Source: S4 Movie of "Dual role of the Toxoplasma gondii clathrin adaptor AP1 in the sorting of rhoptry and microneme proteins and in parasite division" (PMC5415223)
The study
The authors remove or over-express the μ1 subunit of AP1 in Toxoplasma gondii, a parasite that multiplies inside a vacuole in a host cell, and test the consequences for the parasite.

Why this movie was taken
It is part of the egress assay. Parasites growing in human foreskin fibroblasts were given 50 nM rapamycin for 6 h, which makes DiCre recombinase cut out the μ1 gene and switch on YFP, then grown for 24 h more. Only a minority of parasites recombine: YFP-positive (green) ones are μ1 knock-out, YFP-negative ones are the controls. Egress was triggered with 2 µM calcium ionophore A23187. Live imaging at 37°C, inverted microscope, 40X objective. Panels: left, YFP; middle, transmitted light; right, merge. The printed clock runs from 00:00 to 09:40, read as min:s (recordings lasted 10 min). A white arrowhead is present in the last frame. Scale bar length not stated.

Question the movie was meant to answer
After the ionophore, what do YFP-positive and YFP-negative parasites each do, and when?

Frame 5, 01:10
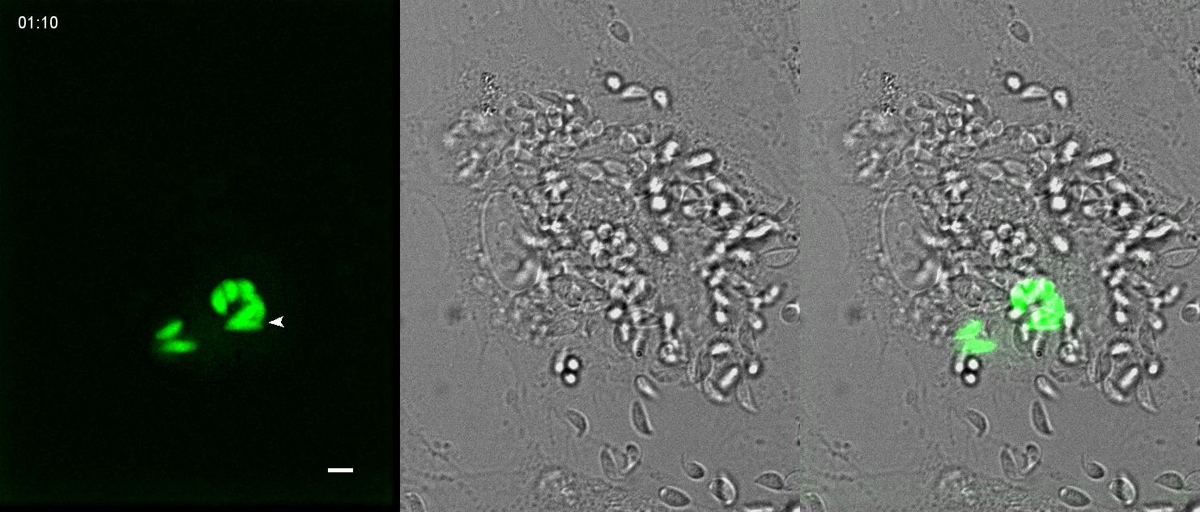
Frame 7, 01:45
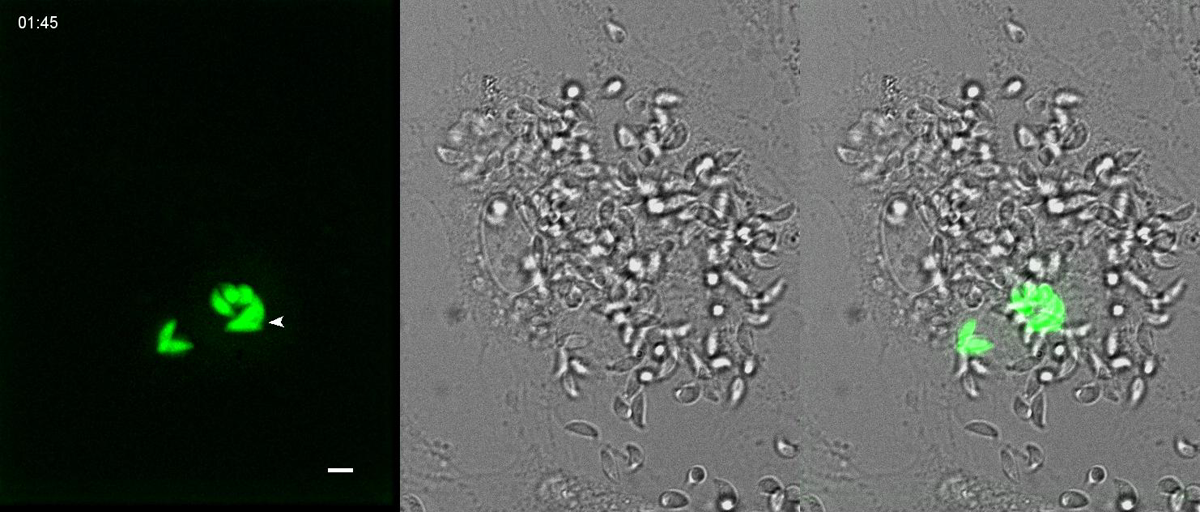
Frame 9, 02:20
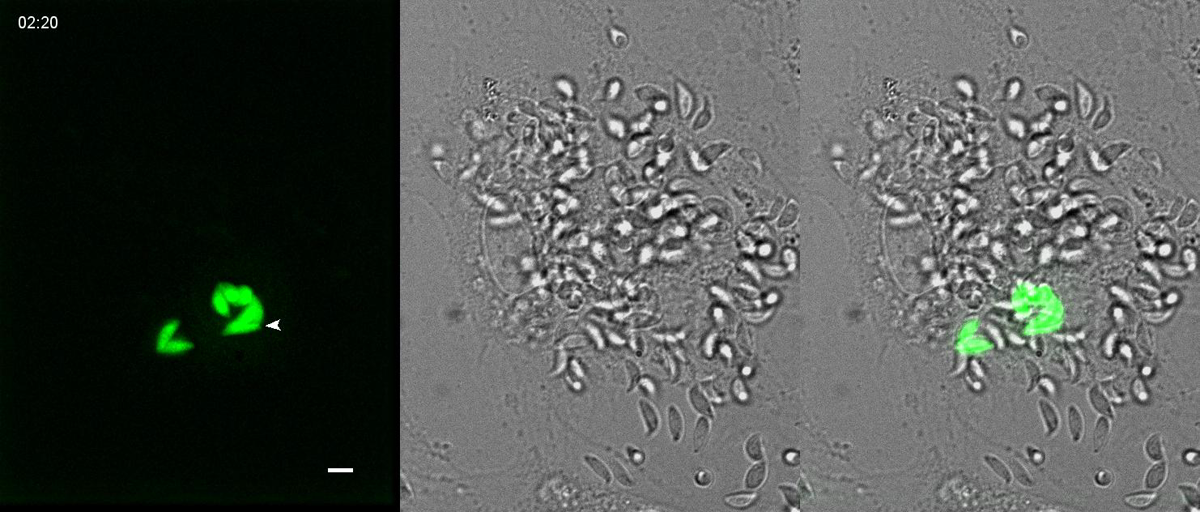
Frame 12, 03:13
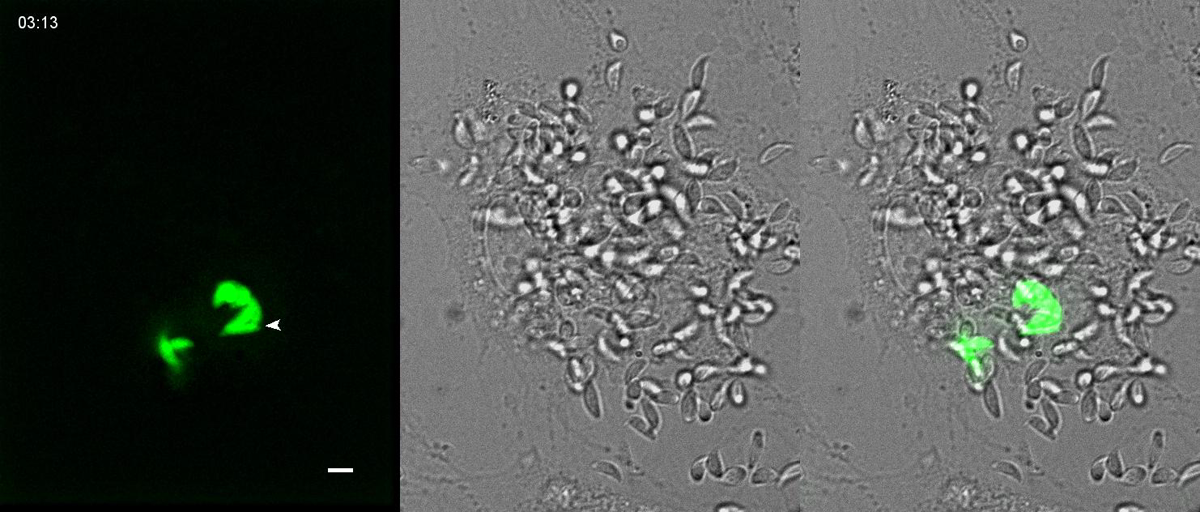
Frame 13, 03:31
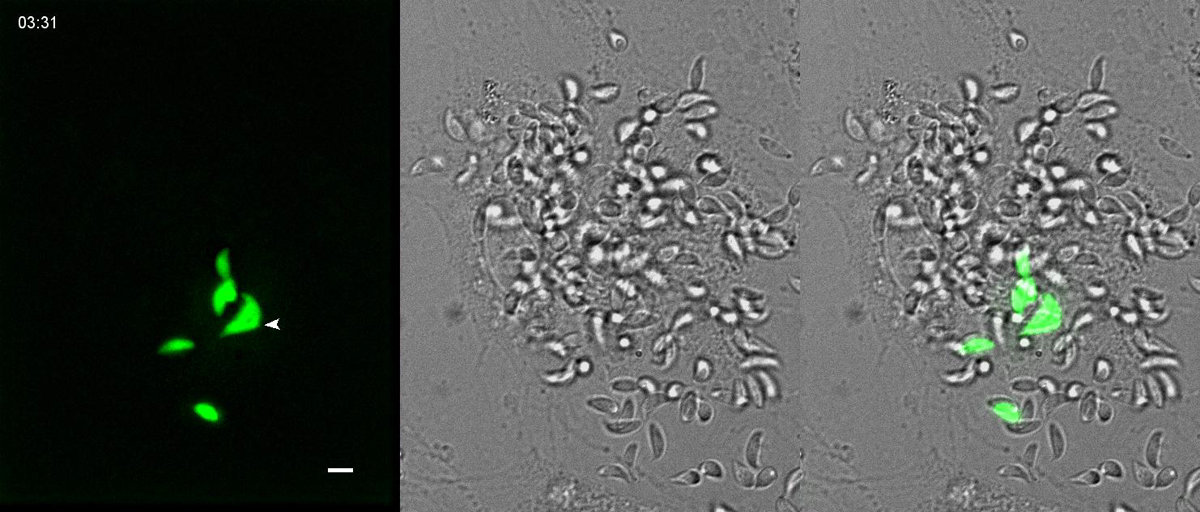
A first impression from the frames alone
Both displacements of the pair are led by, or directed toward, the end where the parasites meet, which conflicts with active gliding by posterior-linked sisters. Frames: at 01:10 and 01:28 the two parasites converge at the end facing away from the rosette, which is their direction of travel. At 03:13 to 03:31 the arm whose free tip points back and up leaves in the opposite direction, past the vertex. Established: tachyzoites glide apical end first, and sisters are normally linked posteriorly. Inference: if the vertex is posterior, the pair moved tail-first and was probably pushed or expelled. If it is apical, the pair may have glided, but their contact is not the usual sister link. The leaving parasite could also have flipped between frames.

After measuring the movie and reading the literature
Mutant parasite leaves contact with touching end leading
Two mutant Toxoplasma parasites left their group and came to rest in a V, and one then slid away with its touching end leading, which fits ordinary forward gliding, although which end was the head cannot be seen.

What cannot be known comes first. This is one pair in one movie, with no apical or posterior marker and 17.6 s between frames. Which end of either parasite is its head is unseen, and no other opened movie shows egress.

After the ionophore opens the host cell, two YFP-positive (μ1 knock-out) parasites leave their rosette and rest about 88 s as a V whose closed end faces away from the rosette. One then departs. The first reader argued that the closed end led both moves, which would conflict with gliding by sisters joined at their posterior ends.

The second move, the only one testable, supports the geometry. At 03:13 the leaving parasite was caught in mid-exposure as a continuous streak through the vertex and beyond. A vertex-first slide fits that image with residual 10.9, against 15.2 for a flip over the other arm, 24.1 for a flip on the open side and 29.6 for leaving free-tip first; synthetic images of each were told apart. The slide path was drawn from the streak, so this favours it somewhat.

The first move is less clear. The bodies blur, and one arm turned about 45 degrees between 01:10 and 01:28, so the leading end cannot be followed. At 01:10 the bodies are resolved as two ridges in six of six columns, and the dip between them largely vanishes near the vertex afterwards. But the dip is shallow near the tips and the fitted distance between ends barely changes, so early contact is not excluded. When one leaves, the partner stays put, intact, with no visible bridge. A lasting link is therefore unlikely, not ruled out.

The simplest reading is that two unlinked parasites moved out forwards, touched or overlapped at their front ends, and one went on. It follows the first reader's second branch, and needs no tail-first movement or expulsion. Forward polarity is inferred from established behaviour, helped only weakly by a narrower vertex end in the partner. Pushing by the crowd cannot be separated from gliding here. The contact itself looks ordinary: YFP-negative neighbours touch tip to tip or in Vs in at least three of four frames viewed, by eye.

The paper reports that some knock-outs escape while others stay tethered, and plots egressed vacuoles (Fig 5E), not the leading end. Ionophore is reported to collapse the actin network between parasites before egress, so unlinked exit is expected; backward sliding and patch gliding are known elsewhere. Only the geometry of one pair is left as new.

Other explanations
1. Passive displacement or pushing by the escaping crowd: 15%. For: dense moving neighbours and lysis. Against: the second move follows the body axis after about 88 s of rest, and the partner hardly moves. Not separable from gliding without motor inhibition.
2. Sisters linked at posterior ends, moving tail-first: 8%. For: abnormal basal connections in knock-outs; fitted end separation at frame 5 does not exclude contact. Against: two ridges with a dip at frame 5 and no visible bridge at frame 13. A thin dim thread could escape detection.
3. Backward or patch gliding of unlinked parasites: 6%. Known elsewhere; no back-and-forth cycle was measured here, and without polarity it cannot be excluded.
4. The leaving parasite flipped before leaving: 6%. A flip over the right arm fits frame 12 worse (15.2 against 10.9) and via the left much worse (24.1), but the slide path was drawn from the data.

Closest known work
Nearest: PMC5415223 (source, opened): some knock-outs escape and others stay tethered. Left as new: only the geometry of one pair, with no polarity.
PMC5375643 (opened): A23187 collapses the F-actin network joining parasites before egress, and the residual body is left behind. Agrees with unlinked exit; different strain and marker.
PMC2622761 (opened): normal daughters attach to the residual body posteriorly; Rab11A-defective ones stay fused laterally. Fixed intracellular parasites, no egress.
PMC9436145 (opened): Pcr2 knock-outs show sudden forward movement with pauses or backward sliding during egress.
PMC11631758 (opened): forward gliding, twirling on the posterior end, back-and-forth patch gliding.

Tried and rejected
YFP taper as polarity marker: weak in the stationary parasite, unstable in the leaving one.
Frame-4 edge blur as direction marker: uninformative.
Left-end separation from capsule fits as proof that the ends met later: 10.1 px against 8.0-8.9, not decisive.
A new transmitted-light body near (192,400) in frame 12 as the leaving parasite: plausible, but identity, channel order and channel offset are uncertain.
Failed or partial scripts: checks, and the sector measure in a check, redone in a check.

